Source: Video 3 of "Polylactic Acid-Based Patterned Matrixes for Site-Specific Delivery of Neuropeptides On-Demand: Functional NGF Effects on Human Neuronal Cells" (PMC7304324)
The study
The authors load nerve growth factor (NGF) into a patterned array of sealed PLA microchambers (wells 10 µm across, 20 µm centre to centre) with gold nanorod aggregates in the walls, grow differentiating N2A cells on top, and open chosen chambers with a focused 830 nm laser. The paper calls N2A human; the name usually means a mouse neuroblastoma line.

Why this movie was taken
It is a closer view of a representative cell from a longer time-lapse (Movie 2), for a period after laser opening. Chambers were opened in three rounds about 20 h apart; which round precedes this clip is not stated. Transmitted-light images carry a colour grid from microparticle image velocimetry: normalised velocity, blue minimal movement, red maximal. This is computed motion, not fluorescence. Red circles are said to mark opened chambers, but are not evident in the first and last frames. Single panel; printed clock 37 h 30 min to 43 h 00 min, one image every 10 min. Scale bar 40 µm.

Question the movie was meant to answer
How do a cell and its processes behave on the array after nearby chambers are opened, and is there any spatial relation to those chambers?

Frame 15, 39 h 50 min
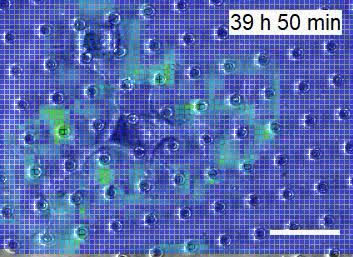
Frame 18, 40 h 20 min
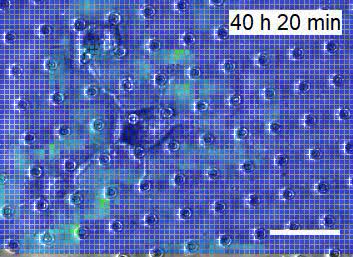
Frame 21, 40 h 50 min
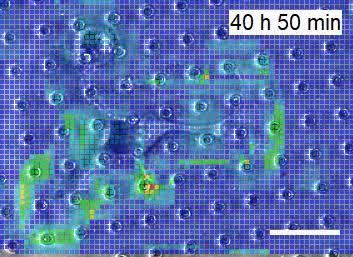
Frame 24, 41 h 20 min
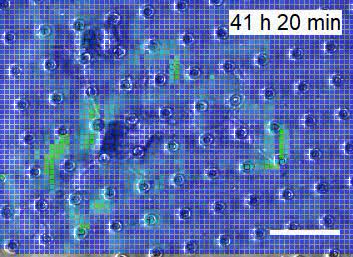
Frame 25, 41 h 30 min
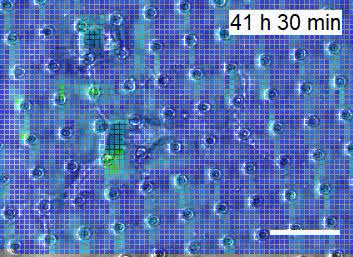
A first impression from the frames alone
The cell may make its processes by withdrawing a thin sheet between fixed points, not by pushing out tips. Seen: a broken ring of computed motion surrounds the cell at 39:10 to 39:50, over floor that looks empty. Later the same territory holds slender strands joined to the body by smooth concave margins, clearest at 42:30 to 43:00. No advancing growth cone can be followed. Known: concave edges between adhesions are typical of contractile cell margins, and processes can be left behind when a lamella retracts. Inference: the wells and the floor beside them could hold the membrane at points while the sheet between them withdraws. The 'outgrowth' toward chambers would then be a residue of earlier spreading, which would change how velocimetry and process length are read as an NGF response.

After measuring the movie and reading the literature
Nerve-cell branch forms where curved edges came and went
In one cell, thin curved edges between wells appeared and vanished three times over floor that looked empty before a branched process settled there; only one of its three measured strands formed in an order that does not fit simple outward growth, and whether a thin sheet was present is untested.

The reader proposed that this cell's processes are left when a thin sheet withdraws between fixed points. What cannot be tested comes first: there is no membrane or actin label, no inhibitor, no independent second cell, and I did not run a control on other paths at the same distance from this cell. The order of strand appearance favours withdrawal in one of three strands.

I removed the colour grid by regressing brightness on overlay colour. The floor in the ring zone proves not to be bare. On the right flank, thin curved edges came and went in three episodes (frames 5-7, 13, 20-22) before a lasting Y-shaped process settled there from about 42:10. The first, at 38:10-38:20, is an oval arc between wells with a bright node at its far end; it precedes the ring and is faintly visible in untouched frames. Concave margins between wells also show in the published raw image at 37 h.

Along the upper-right strand, the distal stretch is stable from frame 24 and the stretch joining it to the junction only from frame 29. A single tip advancing from the body would not give that order, though a focus or stage shift at frames 24-25 may contribute. The lower-right strand behaves oppositely: its inner part appears first and its tip advances to the next well at frames 28-30. The lower-left strand is ambiguous. The clearest early arc does not coincide with the later strand (0.12 of the path at frame 6), and the right margin moves in and out rather than narrowing once.

The motion ring is a poor map of membrane. It uses a 40-pixel window, a simulated body spreads false motion up to 30 px, and similar rings surround rounded cells. Still, motion at 35-70 um exceeds the far field in frames 11-24, so something moves there.

My best account, for this cell only, is cyclic spreading and withdrawal with edges ending at wells, plus local tip advance (about 0.5). Bowed neurites extending and retracting are close behind (about 0.38). Sheet, adhesion at wells, contraction and NGF's role are untested.

The source paper calls this directed outgrowth and shows endpoints in Figure 7. Lamellipodium collapse leaving attached fibres (PMC3705140), arcs across gaps (PMC8391736) and actin arcs and meshwork in early neurons (PMC5800654) are known. The remaining value is a caution against reading process position or velocimetry in this clip as guidance.

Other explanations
1. Repeated extension and retraction of ordinary neurites with small growth cones, the arcs being bowed neurites. For: node with fan shape at f6; lower-right tip advance f25-30; outward order in the lower-right strand. Against: oval outline at f5-6, paired concave margins at f20-22, upper-right distal strand before its connection. About 0.38.
2. The ring is only a correlation-window halo of the body. For: rings round rounded cells and the synthetic halo. Against: simulated halo gone by 30 px while motion reaches 35-70 um, and edges are visible there. About 0.05 for the whole finding, though it probably shapes the ring's boxy outline.
3. Focus change reveals pre-existing strands. For: focus jump at 37:30, about 3 px shift between frames 24 and 25, just when the distal strand becomes stable. Against: wells look steady within the clip and edges appear, vanish and return. About 0.07.
4. Attraction to the round-3 chambers. Movie 2 circles three chambers at upper right from 37:30 and one branch ends beside that line, but processes also run lower left and lower right. One cell cannot test it; not exclusive of the above.

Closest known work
Nearest opened: PMC3705140 (passages): NG108-15 growth cones lose their lamellipodium and leave attached retraction fibres or a halted neurite, with regrowth along remnants described; differs in being growth cones on an ordinary substrate, not a whole cell margin on wells. PMC8391736 (passages): U2OS cells form inward-bent actin arcs across non-adhesive gaps; same geometry, not neuronal, no processes. PMC5800654 (passages): hippocampal neurons with circumferential actin meshwork and arcs on stiff gels, segmented meshwork linked to neuritogenesis after myosin inhibition; no wells. PMC8807500 (passages): growth-cone-led extension as the standard view. PMC3335126 and PMC4532915: search listing only. Left as new: only this sequence in one N2A cell on a well array, with a sheet inferred.

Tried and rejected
Minimum-channel overlay removal left heavy grid noise; replaced by chroma regression. Seeking the event in another Movie 2 cell failed. The halo profile around a rounded cell was uninformative. A ring that is only halo was rejected on distance, with pixel scale unknown. One steadily narrowing sheet was not supported. Distal-first order as a general rule was dropped: 1 of 3 strands. Searches in openly licensed titles and abstracts found no direct match for neurites made by lamella withdrawal between topographic features.

